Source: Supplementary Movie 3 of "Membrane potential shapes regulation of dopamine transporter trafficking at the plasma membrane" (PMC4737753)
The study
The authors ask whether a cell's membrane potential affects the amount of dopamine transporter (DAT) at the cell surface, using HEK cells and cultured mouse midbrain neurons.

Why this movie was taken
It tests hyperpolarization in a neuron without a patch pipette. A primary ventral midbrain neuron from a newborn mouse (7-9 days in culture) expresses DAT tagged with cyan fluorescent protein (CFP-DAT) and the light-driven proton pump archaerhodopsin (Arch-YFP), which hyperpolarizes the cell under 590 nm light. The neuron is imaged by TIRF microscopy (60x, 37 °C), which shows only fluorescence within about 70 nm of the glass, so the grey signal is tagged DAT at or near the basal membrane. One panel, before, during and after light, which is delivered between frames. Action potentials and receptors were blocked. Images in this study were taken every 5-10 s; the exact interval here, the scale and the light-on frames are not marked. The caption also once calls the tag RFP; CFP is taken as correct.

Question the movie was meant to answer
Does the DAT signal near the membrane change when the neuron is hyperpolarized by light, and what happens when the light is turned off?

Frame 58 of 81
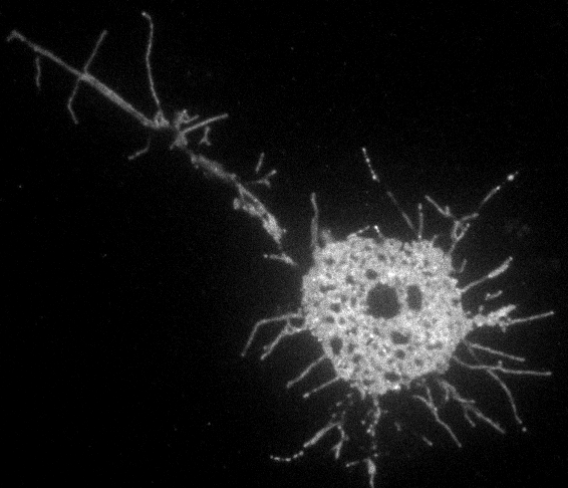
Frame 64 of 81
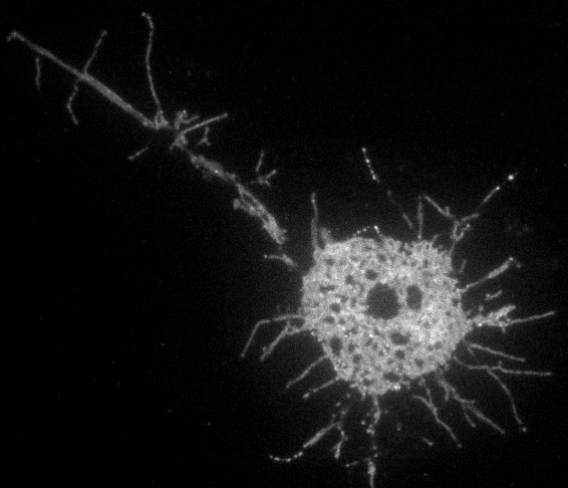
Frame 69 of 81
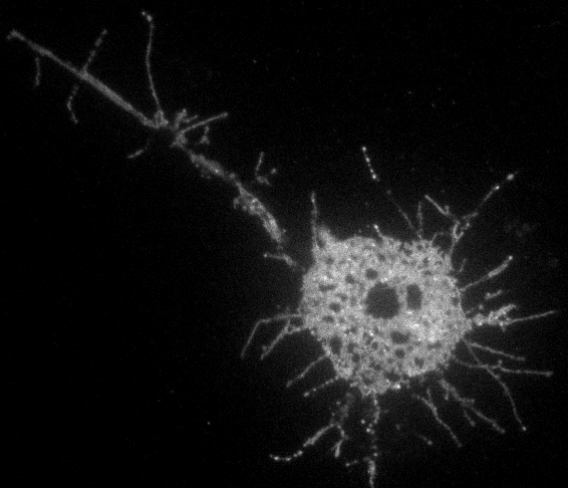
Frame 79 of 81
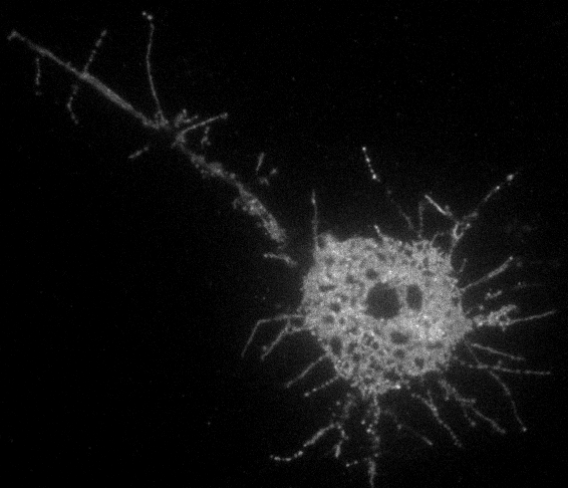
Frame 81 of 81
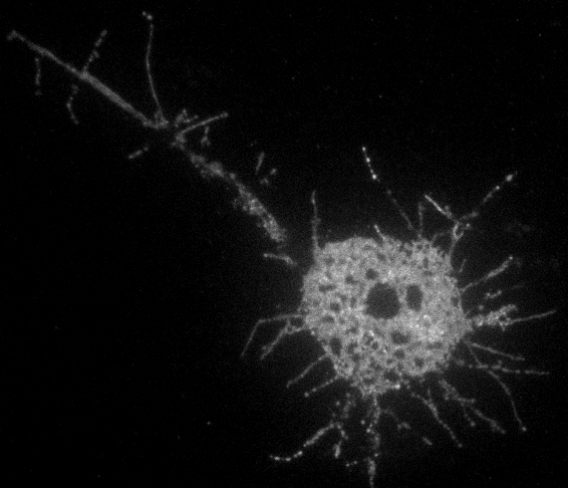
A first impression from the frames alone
Signal falls well below baseline, with its own fast and slow phases. The fall starts late and abruptly and is fastest to frame 69. It then slows, leaving the soma about 22% and the processes 33-38% below their start. Simple return of recruited DAT would stop at baseline. Steady bleaching does not fit the flat first 20 frames. The overshoot could be rebound internalization, membrane easing off the glass, light-dependent loss of CFP brightness, or dimmer illumination.

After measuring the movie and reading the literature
Transporter signal falls below its starting level
In this one neuron, the dopamine-transporter signal at the glass rose and then fell to about a quarter (cell body) to 35-40% (thin processes) below its starting level, but the movie cannot tell whether transporter left the membrane, the membrane moved or the fluorescence dimmed.

What cannot be tested comes first. This is one neuron, with no membrane dye, widefield channel, endocytosis block or raw Arch-negative movie. The cause of the fall is therefore open.

What is seen is solid. The soma rises to 1.12 of baseline, holds near 1.06, bends down at frame 56 and ends at 0.76-0.78; processes end near 0.59-0.66. Of 37 process segments chosen without looking at later frames, 36 end below baseline. The fall slows at frames 68-71 but never levels off. Linear bleach correction, as in the paper, lifts the soma to about 0.85 and leaves an undershoot. Focus, drift, saturation and repeated frames do not account for it.

Two points change the first reader's description. The fall is not simultaneous: 18 of 36 segments with a detected loss begin it at frames 39-53. And the thin processes turn beaded, which suggested to me that reshaping caused the loss. The unselected test went against that: loss came first in 15 of 22 beading segments, beading and final loss are unrelated, and non-beading segments lose as much. Beading stays as a visible change of this cell, not as an explanation.

Light timing is inferred. The caption's 0:01 and 0:03 s and the 180 s light bar fit light from frame 20 to 56 at 5 s per frame. This puts the soma's bend, but not the early process decline, at light-off.

Could it be dimming? Rim, centre and processes fall by different amounts, and the soma's late change is 1.6-2.3 times as patchy as equal-lag changes earlier. But every soma patch percentile falls and the haze falls as much as the cell, so a shared optical component cannot be excluded. The count of brightening spots does not discriminate and I withdraw it.

The paper shows the result partly. Fig. 7h's Arch+ mean dips to about 0.95, level with the Arch- control, before stepping up. The text calls the effect reversible and I found no mention of an undershoot or beads. HEK cells do not undershoot in the plotted time. The other two movies lack the stimulus and also lose signal.

I favour, weakly at 35%, a composite: return of the light-driven gain, bleaching, and a general change in this cell's contact or health. Rebound internalization stays at 20%. The lesson is limited: this movie alone does not show a clean return to baseline.

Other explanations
1. Rebound internalization of DAT below baseline, about 20%. For: soma bend coincides with inferred light-off; depolarization drives dynamin/CaMKII-dependent loss in HEK. Against: TTX present; voltage recovers to about its start (Fig. 7d); HEK cells returned from -60 mV stay above baseline within the plotted time; Arch+ group mean ends no lower than Arch-; half of the process segments fall before frame 56; near-cell haze falls at least as much as the cell (haze/soma 0.96 to 0.92), whereas internalized DAT might be expected to keep some haze.
2. Return to baseline plus bleaching that is faster or less linear in this cell, about 20%. For: correction shrinks the soma deficit; the paper reports drift up to -3%/min. Against: slope changes sharply near frame 56; processes are nearly flat at baseline; undershoot survives linear correction.
3. Dimmer laser or altered TIRF angle, about 15%. For: soma, processes, haze and holes all fall, every soma patch included. Against: Methods say intensity was constant; rim/centre and soma/process differences; extra patchiness, though modest. A shared component up to about 15-20% is not excluded.
4. pH, energy transfer or other effect on CFP brightness, about 7%. Arch raises pH in boutons; ECFP is weakly pH-sensitive near neutral (established knowledge); no large effect in Arch- cells.
5. Focus drift, about 3%: texture steady.

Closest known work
Nearest: PMC4737753 (source; passages and figures opened). Same protocol, rise and fall. Left as new: the size of the undershoot in one raw movie, its larger size in processes, and the beading; none has a demonstrated cause.
PMC9943899 (opened): receptor-driven biphasic DAT insertion then retrieval in slices; returns to baseline, biotinylation, no voltage step.
PMC4999416 (opened): Arch raises pH in boutons; same tool, no DAT.
PMC5511133 (opened): DAT enriched in filopodia; no voltage or undershoot.
PMC7109268, PMC6946540, PMC12502544: abstracts only; analogies for Arch side effects, blue-light effects and dendritic beading.

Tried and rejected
Beading as cause of the loss: failed in 37 unselected segments; also, pooled process unevenness is at its lowest, not raised, at frames 51-60 (DoG/mean 0.167-0.169 against 0.175-0.190 at baseline) and rises only from about frame 66. Brightening-spot count as evidence against dimming: withdrawn, since equal-lag comparisons give more spots (153, 148, 43) than the late one (22), the first two during the general rise; individual spots do brighten. Focus loss, mask/drift error, saturation and repeats rejected. Off-cell haze as lamp reference abandoned: it follows the cell. The earlier short-lag patch null (SD 0.019) was too lenient and is replaced.

